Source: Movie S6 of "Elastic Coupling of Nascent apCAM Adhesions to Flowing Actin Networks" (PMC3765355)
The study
The authors place beads coated with apCAM, an immunoglobulin-family cell adhesion molecule, on growth cones of cultured Aplysia bag cell neurons. They hold the beads with optical traps and study how newly forming adhesions connect mechanically to the actin network inside, which flows from the cell edge toward the centre (retrograde flow).

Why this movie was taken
It looks at the cell around beads held in place. Four apCAM-coated beads (2 µm polystyrene in the methods) were restrained at the same time by stationary optical traps on the peripheral (P) domain of one growth cone; the paper also names a transition (T) zone and a central (C) domain. No drug treatment is mentioned. Single-panel DIC time-lapse, no fluorescent marker: contrast reflects refractive index differences. Yellow arrows in the movie were added by the authors. Field of view 40 × 33 µm. There are 212 frames; the figure legend gives 0 to 211 s (about 1 s per frame), but the movie caption says 237 s. No clock is visible in the first and last frames.

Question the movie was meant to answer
What happens to the restrained beads, and to the growth cone around them, over time?

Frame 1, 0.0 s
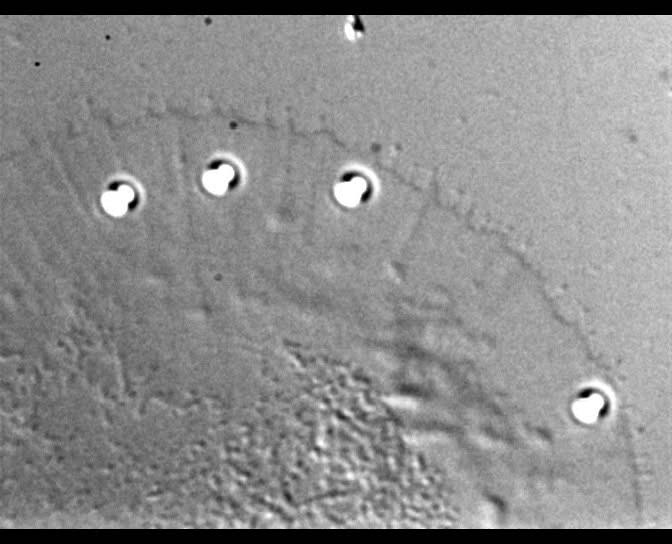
The growth cone of this Aplysia bag cell neuron spreads as a thin, fan-shaped sheet with its three domains in place. Its peripheral domain is smooth and nearly organelle-free, crossed by faint radial lines that are probably filopodial actin bundles running in from a scalloped edge with short projecting tips. The central domain is crowded with granular organelles, which in these neurons arrive along microtubules. Between them, irregular ridges mark the transition zone, most clearly on the flank toward the fourth bead.

In such growth cones, actin assembles at the leading edge, and myosin II pulling together with the push of edge assembly drives the network rearward. Filaments are disassembled all along the way, across the peripheral domain, and the bundle roots bend and buckle in the transition zone (PMC3281045). A still frame cannot show that flow.

The apCAM-coated beads imitate an adhesive partner. If apCAM on the neuron's surface binds them and links to the moving actin, the flow should pull them inward while the traps resist. The experiment asks whether that linkage strengthens enough to overcome the traps, and whether the cell reorganizes around the contacts.

For now, all four beads sit in the peripheral domain, about 2–5 µm behind the edge. No organelle-rich extension reaches toward any bead, and neither the edge nor the actin bundles are visibly distorted, so this is a baseline with no evident response yet.

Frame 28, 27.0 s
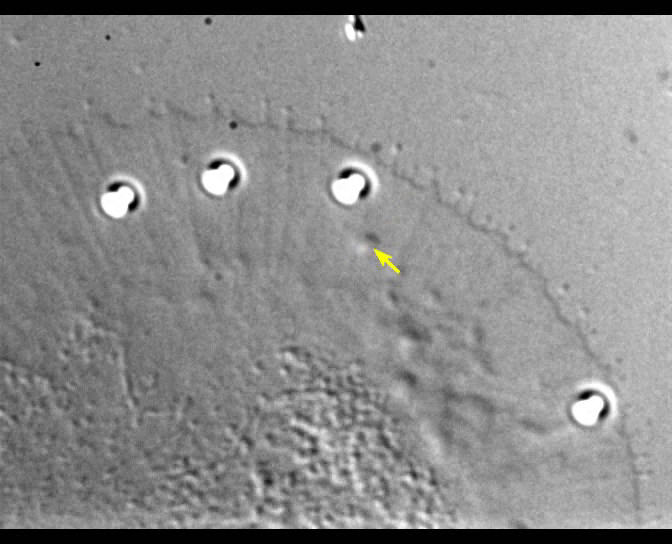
Retrograde flow now becomes visible, and it passes the third bead without dragging it inward. By about 14 s a small refractile thickening is distinguishable just central to that bead. It then moves steadily toward the central domain, and by 27 s it lies roughly 3 µm from the bead. Judged by the authors' arrow, its speed is about 0.12 µm/s, close to rates reported for actin flow in these growth cones. It is probably a patch of actin or a small membrane ruffle raised where the flowing network meets the contact, then carried off. A transported organelle is possible, but this slow, steady pace fits flow better.

The first bead is tugged about 0.25 µm between roughly 17 and 21 s, partly sideways, and is back by 24 s. That is probably a first weak apCAM–actin link that gave way. The other beads show no sustained inward movement, so their links are either too few or slip before they can overcome the traps.

The transition-zone ridges also break up and partly fade, suggesting continuing actin remodelling there; their apparent return at 11 s is only a repeat of the first image. The central domain has not advanced toward any bead.

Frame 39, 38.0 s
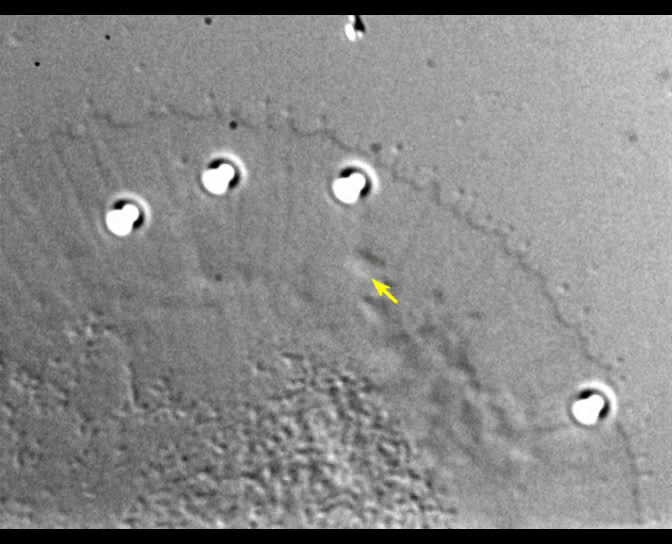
The first bead's contact is now gripping the retrograde flow hard enough to pull against its trap. It barely moves until about 29 s, then shifts inward along the line of the nearby radial actin bundles. It covers a little over 1 µm by 35–36 s, at roughly 0.2 µm/s, as fast as the flow marker by the third bead or faster. The other three hold nearly still, so this is not stage drift. Probably enough apCAM receptors have clustered and engaged the moving actin to act as a clutch. By 37 s the bead springs back 0.2–0.3 µm, so some links have probably yielded. The recoil is much smaller than the advance, which suggests that other links hold while the trap still pulls.

At the third bead, the refractile patch has broadened into a ridge and moved toward the transition zone, still without taking the bead, so coupling differs between contacts within one growth cone. The transition-zone ridges keep remodelling, but organelles of the central domain have not advanced toward any bead.

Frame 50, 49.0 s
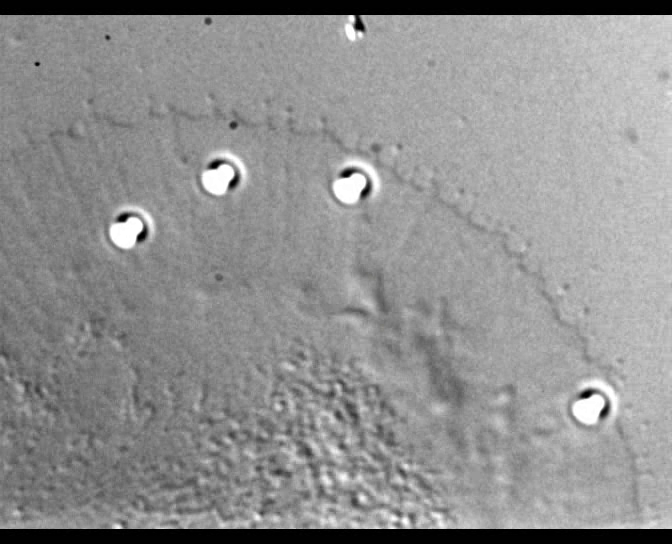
The first bead's contact holds through its pause at 38 s, and the growth cone resumes hauling it inward. The bead creeps at first, then from about 44 s moves at roughly 0.1 µm/s, for a further 0.7–0.8 µm. That speed approaches retrograde flow, suggesting that the apCAM–actin links now slip little. Having travelled well over a bead radius in total, where trap pull usually weakens, it has probably escaped, though the movie does not show force.

The other three beads stay put, so their contacts still slip or remain too weak.

Central to the third bead, the ridge and a neighbouring one sharpen into two angled folds. The inner one advances more slowly (about 0.04 versus 0.08 µm/s), closing the gap, so actin is probably being compressed and buckled as flow slows at the transition zone. A thin arc on the flank forms and fades within seconds, showing rapid turnover there. The organelle-rich central domain shows no clear advance toward any bead.

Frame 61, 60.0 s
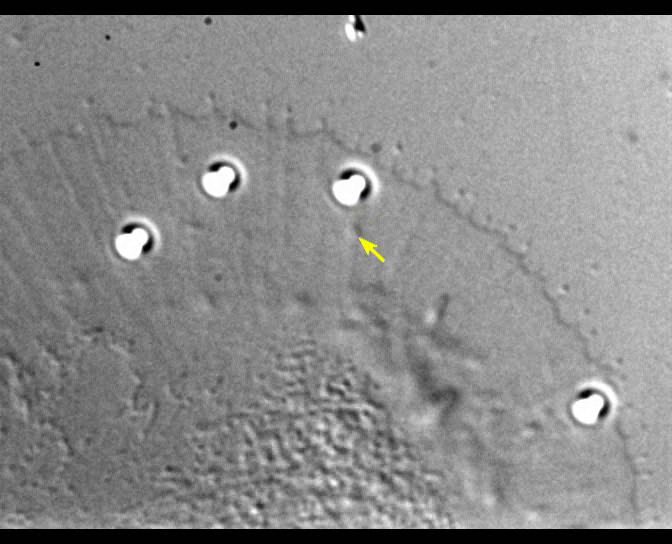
The contact at the third bead sheds a second load into retrograde flow while the bead stays in its trap. A faint refractile patch appears central to it by about 53 s and, judged by the authors' arrow, travels inward at 0.1 µm/s or slightly faster. It follows the first patch by roughly 35–40 s and repeats its path, which makes a chance organelle less likely. Probably actin or membrane builds up at the contact, then slips free as a unit, so coupling there forms and fails repeatedly.

The first bead's contact stays engaged: it rides about 0.75 µm farther inward, at some 0.07 µm/s, somewhat below flow, so some slippage or residual trap drag probably remains. The second bead, motionless until now, begins to be drawn inward from about 50 s and has shifted about 0.1 µm by 60 s, so its contact is probably starting to load too. The fourth holds.

The earlier angled folds flatten and lose contrast, while darker folds sharpen on the flank toward the fourth bead, consistent with actin turning over in the transition zone. A thin line forms across the granular central domain, perhaps an actin arc or microtubule bundle, but organelles still do not advance toward any bead.

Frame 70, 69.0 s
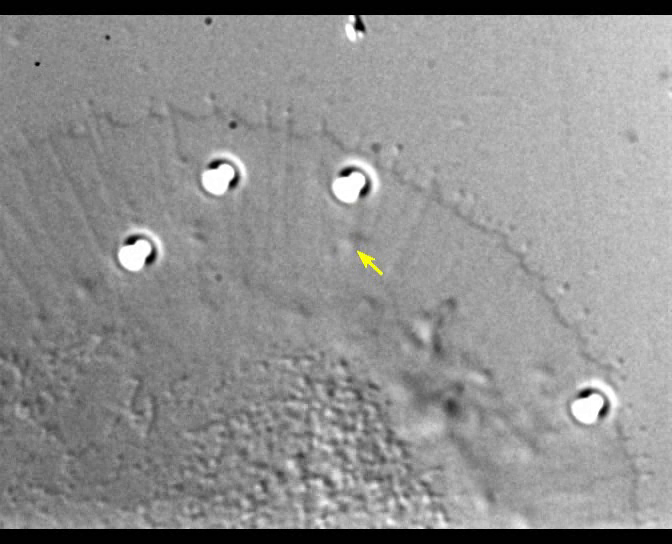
The growth cone grips the second bead briefly and loses it. The bead is drawn to about 0.2 µm inward by 62 s, then snaps back to its starting position by 64 s, while the third and fourth hold, so this is not stage drift. Probably apCAM–actin links held for about 10 s as flow stretched them, then broke under the trap's pull. A faint patch central to this bead darkens and creeps inward. It was already well clear of the bead before the recoil, so it may be material shed earlier, but its origin was not seen.

The first bead's contact behaves differently: it carries its bead inward without a pause for another 0.7 µm, at about 0.08 µm/s. The patch shed at the third bead moves at about 0.09 µm/s, judged by the authors' arrow. The first bead's clutch therefore probably slips little, while the third bead's contact still fails to transmit enough force to shift it.

In the transition zone, the folds on the fourth bead's flank fragment and gather around a compact dark focus, consistent with arriving actin being compressed and disassembled. Central-domain organelles jostle from second to second, but their front does not advance, so no microtubule-led extension toward the moving bead is evident.

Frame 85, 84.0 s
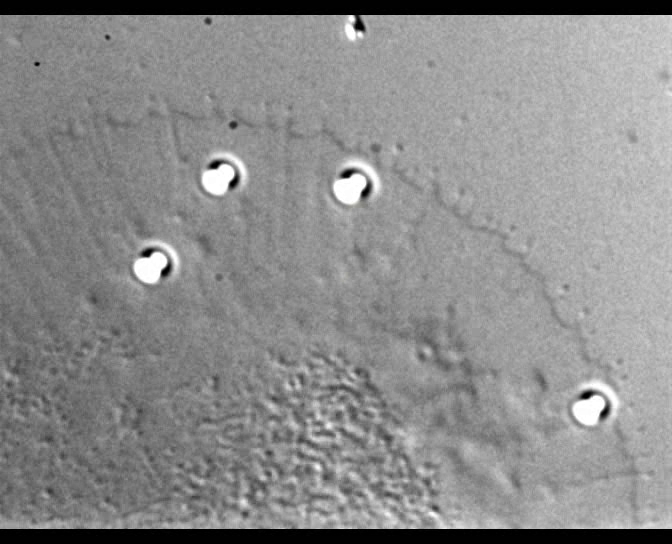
The first bead's contact stays coupled to retrograde flow and carries its bead about 1.2 µm farther inward. Movement is slow until about 74 s (roughly 0.05 µm/s), then nearly doubles to about 0.09 µm/s, close to flow marker speeds. Probably slippage fell or residual trap drag dropped; the movie cannot separate these. The other three beads hold, so the difference between contacts persists.

The patch shed at the third bead slows to about 0.07 µm/s and broadens into several spots, as expected if a piece of actin network loosens on nearing the transition zone. The patch central to the second bead enlarges and drifts inward roughly parallel to the first bead, which fits passive carriage by flow.

In the transition zone, the compact dark focus disperses by about 79 s and finer folds replace it, so it was a transient pile-up. Near the fourth bead, a filopodial actin bundle becomes distinct, running inward from the edge. The organelle front still does not advance; the bead is approaching it.

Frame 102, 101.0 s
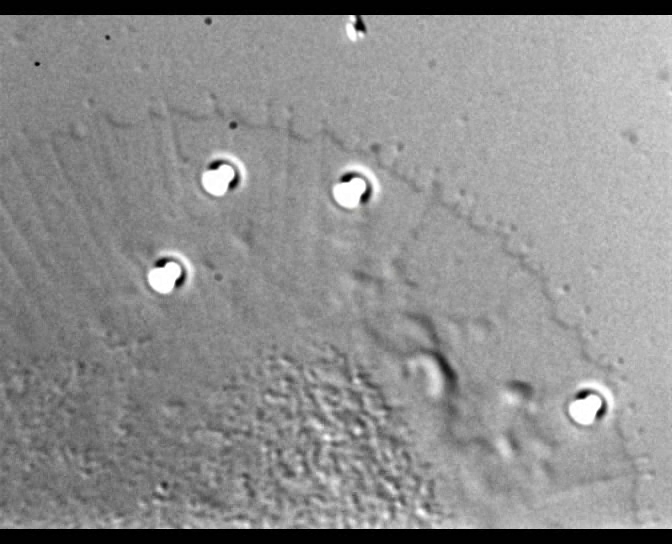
The growth cone now builds a pronounced actin-rich ruffle in its transition zone. From about 87 s, spots beside the central domain, on the flank between the third and fourth beads, merge into a fold. By 95 s it is a curved ridge about 3 µm long with strong refractive contrast, so the sheet has probably thickened or lifted there. The ridge stays almost in place, which fits incoming network piling up and buckling, perhaps with new actin assembly. Transition-zone ruffles called intrapodia are known in growth cones. Smaller ruffles also rise between this ridge and the fourth bead.

The fourth bead's contact makes its first clear attempt to grip: it draws the bead about 0.3 µm inward from 94 to 99 s, then gives back about half within a second or two. The third bead creeps about 0.2 µm inward without recoil, so its contact is probably loading. It also sheds a third faint patch near 87 s, about 35 s after the second; the repeated spacing supports cyclic loading and slipping. The previous patch compacts, then flattens by 101 s.

The first bead rides another 1 µm inward, at about 0.06 µm/s, and the second holds. The organelle front still does not advance.

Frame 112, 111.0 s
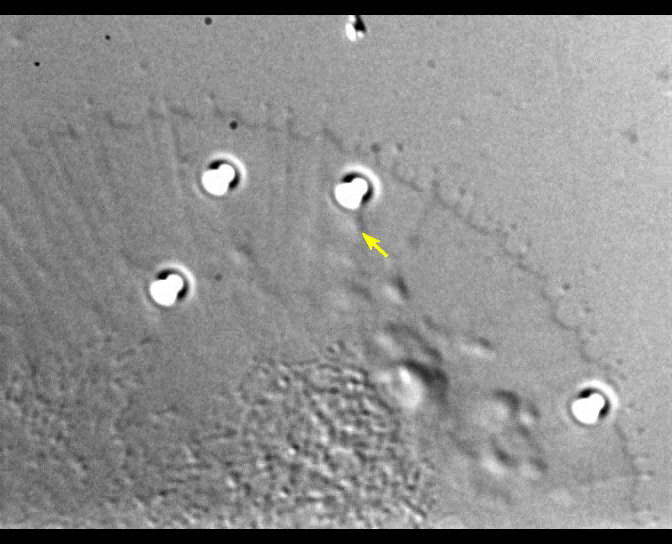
The growth cone's transition-zone ruffle now moves with the network instead of standing still. Its curved ridge broadens, rounds up and travels a little over 1 µm, at roughly 0.12 µm/s, until it presses close to the organelle border. Probably the thickened actin is swept inward while it is remodelled. New small folds form toward the edge and the fourth bead, so ruffling is spreading across this flank.

The third bead's contact lets go of material again: a thin dark streak emerges on its central side and lengthens to about 1 µm by 111 s. It appears only about 15 s after the patch near 87 s, so release is recurrent but less regular than the 35 s cycle I proposed. Meanwhile the bead is pulled a further 0.15–0.2 µm inward by 108 s and then slips back about 0.1 µm. The contact is therefore probably loading, with only part of its links giving way. Farther inward, a faint spot condenses and rides at about 0.1 µm/s.

The fourth bead loses the rest of its earlier shift by about 103 s, so that grip has failed. The first bead moves another 0.75 µm, still coupled, and the second holds. Organelles still do not advance.

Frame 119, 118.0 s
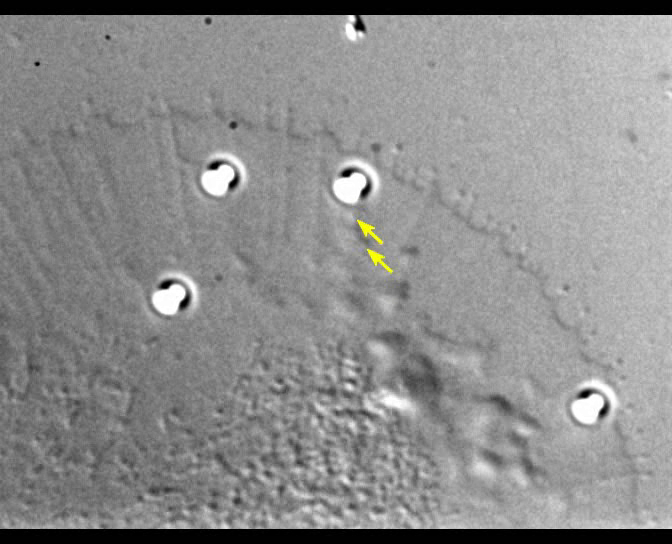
The third bead's contact now fails under load. Between about 114 and 118 s the bead springs roughly 0.35 µm back toward the cell edge, against retrograde flow, while the second bead holds, so stage drift is unlikely. The streak attached to its central side had been lengthening at about 0.14 µm/s. As the bead recoils, the streak's outer end separates from it and is carried inward, its two ends marked by the authors' arrows. Probably flow had stretched an actin-based link and pulled the bead slightly off its trap centre; the link then broke and the trap restored it.

The fourth bead repeats the cycle on a smaller scale: it is drawn about 0.2 µm inward by 115–116 s and is back by 118 s. Loading and failure therefore occur at more than one contact.

The first bead, still coupled, rides inward another 0.6 µm, at 0.08 µm/s.

The large transition-zone ruffle sinks, its relief shrinking to a narrow strip against the organelle border, probably as its actin disassembles or spreads. Organelles still do not advance.

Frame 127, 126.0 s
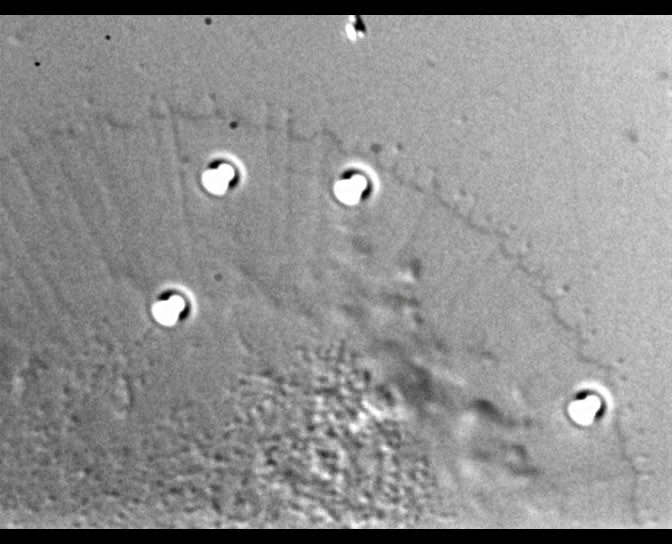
The broken contact at the third bead does not visibly restore its grip, while retrograde flow clears the material it shed. The bead stays close to where it recoiled, creeping inward by no more than about 0.1 µm. The detached fragments travel centrally at roughly 0.1–0.15 µm/s, judged partly by the authors' arrows, and broaden into faint patches. Probably the bead's remaining links slip again, and reloading is only beginning.

The first bead remains coupled, moving about 0.7 µm inward at 0.08 µm/s. The second holds; the fourth shifts inward by about 0.2 µm in the last few seconds, too little yet to call engagement.

In the transition zone, the collapsing ruffle's strip breaks into short pieces among the bordering organelles, as expected if its actin is disassembling. Farther out, a fold facing the fourth bead thickens and moves inward about 1 µm, and a spot central to the third bead sharpens, so new ruffles replace the old. Organelles still do not extend toward any bead.

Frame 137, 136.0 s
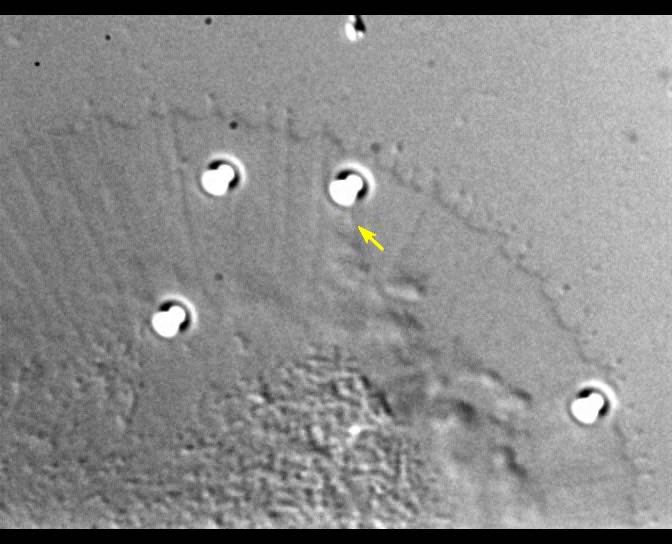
The growth cone re-engages the third bead, so my earlier picture of mere slipping there did not last. From about 133 s, a faint streak emerges on the bead's central side, and the authors' arrow follows its end inward at roughly 0.1–0.2 µm/s. Meanwhile the bead creeps about 0.3 µm, mostly sideways toward the second bead and only slightly inward. Probably new apCAM–actin links are loading on one side of the contact and pulling the bead off its trap centre; a shift this small could still be reversed, as before.

The fourth bead drifts about 0.25 µm back toward the edge, so its earlier inward shift was a weak grip that slipped, or fluctuation. The second holds. The first stays coupled, riding another 0.7 µm at 0.07 µm/s.

Between the third bead and the organelles, a spot widens into a ridge while moving inward at about 0.08 µm/s; the fold facing the fourth bead moves at about 0.12 µm/s. Both fit ruffles carried by flow. The old ruffle's strip shrinks further, and organelles still do not advance.

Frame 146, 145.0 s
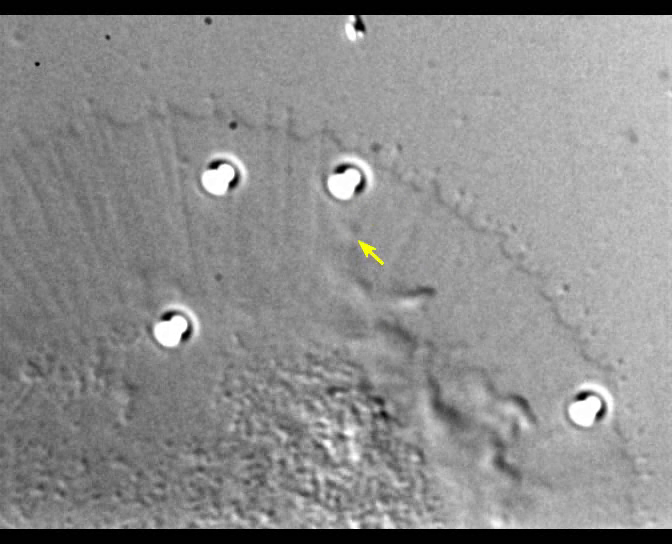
The third bead's contact loses its grip again, so the renewed engagement at 133–136 s was brief. Between 136 and 138 s the bead snaps roughly 0.3 µm toward the cell edge, against retrograde flow. It does not regain that distance, though it stays displaced sideways toward the second bead. The faint patch marked by the authors' arrow keeps moving inward, about 0.8 µm at 0.09 µm/s. This repeats the recoil near 115 s and supports a load-and-fail cycle: apCAM–actin links probably hold for seconds, stretch as flow pulls on them, then break before enough accumulate to beat the trap.

The first bead stays coupled, riding about 0.6 µm inward at 0.06 µm/s. The second holds. The fourth is drawn gradually inward, about 0.25 µm over the interval, so its contact is probably loading again.

In the transition zone, the ridge central to the third bead sharpens while barely moving, and the fold beside the organelle border lengthens along it. Probably incoming actin is being compressed there and reorganized parallel to the central domain. Organelles still do not advance.

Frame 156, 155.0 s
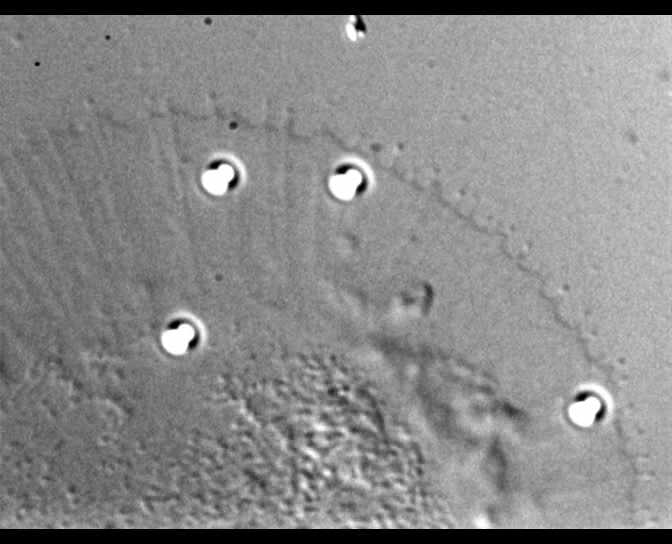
The first bead's contact keeps its hold on retrograde flow. It carries the bead about 0.6 µm farther inward at roughly 0.06 µm/s, without a pause, to beside the outer limit of the organelle-rich central domain. A thin line reaches from the organelle border toward this side for only a second or two near 147–148 s. It could be a probing microtubule or an actin bundle, but no organelles follow it, so the central domain is still not advancing on the bead.

The fourth bead's contact fails and starts again. Drawn to about 0.3 µm inward by 146 s, the bead springs back by 148 s and is pulled in about 0.25 µm once more by 155 s. Such quick returns against the flow look like links breaking, not random wandering. The third bead shifts by no more than about 0.15 µm, so no new loading is evident there. The patch it shed travels inward at about 0.09 µm/s and breaks into faint spots. The second bead holds.

In the transition zone, the straight ridge central to the third bead bends into a hook from about 152 s, probably as compressed actin buckles. The folds between it and the fourth bead soften into broader relief, consistent with their actin spreading or disassembling.

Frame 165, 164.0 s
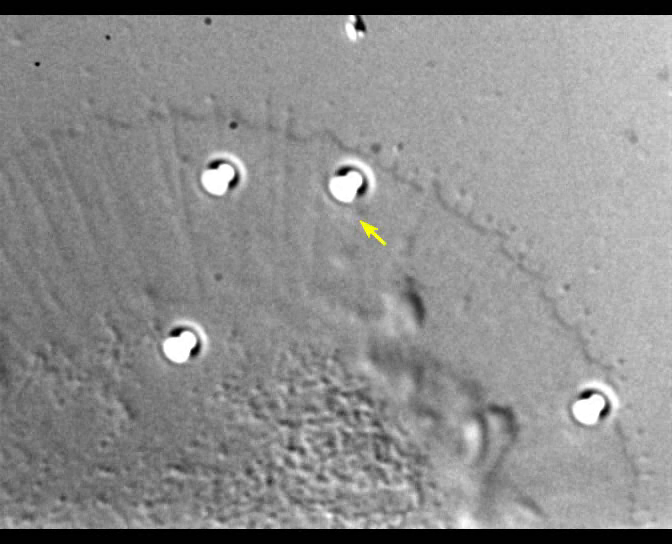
The growth cone's transition zone now raises two strongly refractile ruffles, suggesting that actin keeps piling up and buckling where flow slows. Central to the third bead, the hook fills out into a rounded fold by about 158 s. It then straightens into a narrower ridge while moving little, so the network there is being reshaped more than carried inward. From about 160 s, a second, arched ruffle rises on the flank facing the fourth bead and sharpens through 164 s. New actin assembly may also help lift both.

The fourth bead's contact loads and fails twice. The bead springs about 0.25 µm back toward the edge by 157 s, is drawn inward by the same distance by 161 s, and is released again by 163 s. Each pull lasts only a few seconds, so links there probably break before many can share the load.

The third bead's contact sheds again: the authors' arrow appears at 161 s and follows a very faint feature inward at roughly 0.2 µm/s. The bead itself shifts inward by at most 0.15 µm, so any loading remains too weak to pull it from its trap.

The first bead stays coupled, riding about 0.5 µm inward at 0.05 µm/s, and the second holds. Organelles still do not advance.

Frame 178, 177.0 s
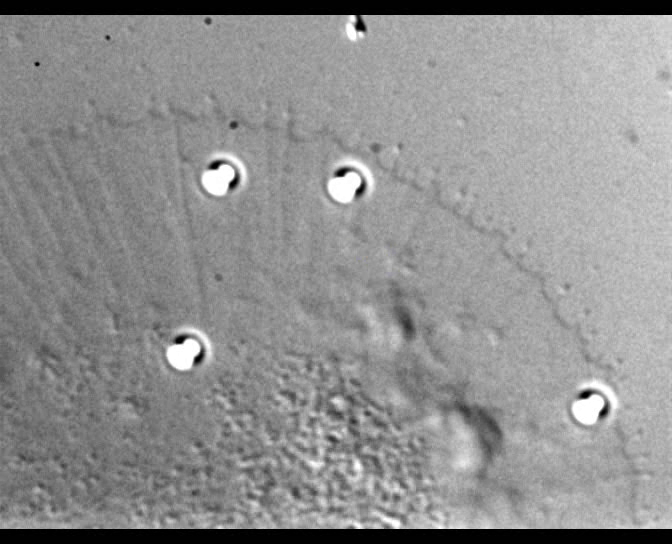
The growth cone now carries its transition-zone ruffles inward instead of mainly reshaping them in place. The fold central to the third bead, slower before, travels steadily about 1.3 µm at roughly 0.1 µm/s, close to flow speed, while shortening. On the flank facing the fourth bead, the outer wall of the arched ruffle closes on the inner one, and by about 173 s they have joined into one broad relief. Probably the trailing actin compresses against slower network near the organelle border while the folds are remodelled.

The third bead's contact keeps losing material to flow: the authors' arrow follows a faint feature about 1.3 µm inward at roughly 0.12 µm/s. The bead slips about 0.2 µm toward the edge by 166 s. It is then drawn back by a similar amount, inward and sideways toward the second bead, so its grip fails and begins to rebuild. The fourth is likewise pulled about 0.2 µm inward by 174 s and released by 176 s.

The first bead rides about 0.5 µm farther at roughly 0.04 µm/s, slower than before. Slower flow or more slippage near the central domain could explain this; in these growth cones flow is slower in the transition zone and central domain than in the periphery (PMC3281045). The second holds, and organelles still do not advance.

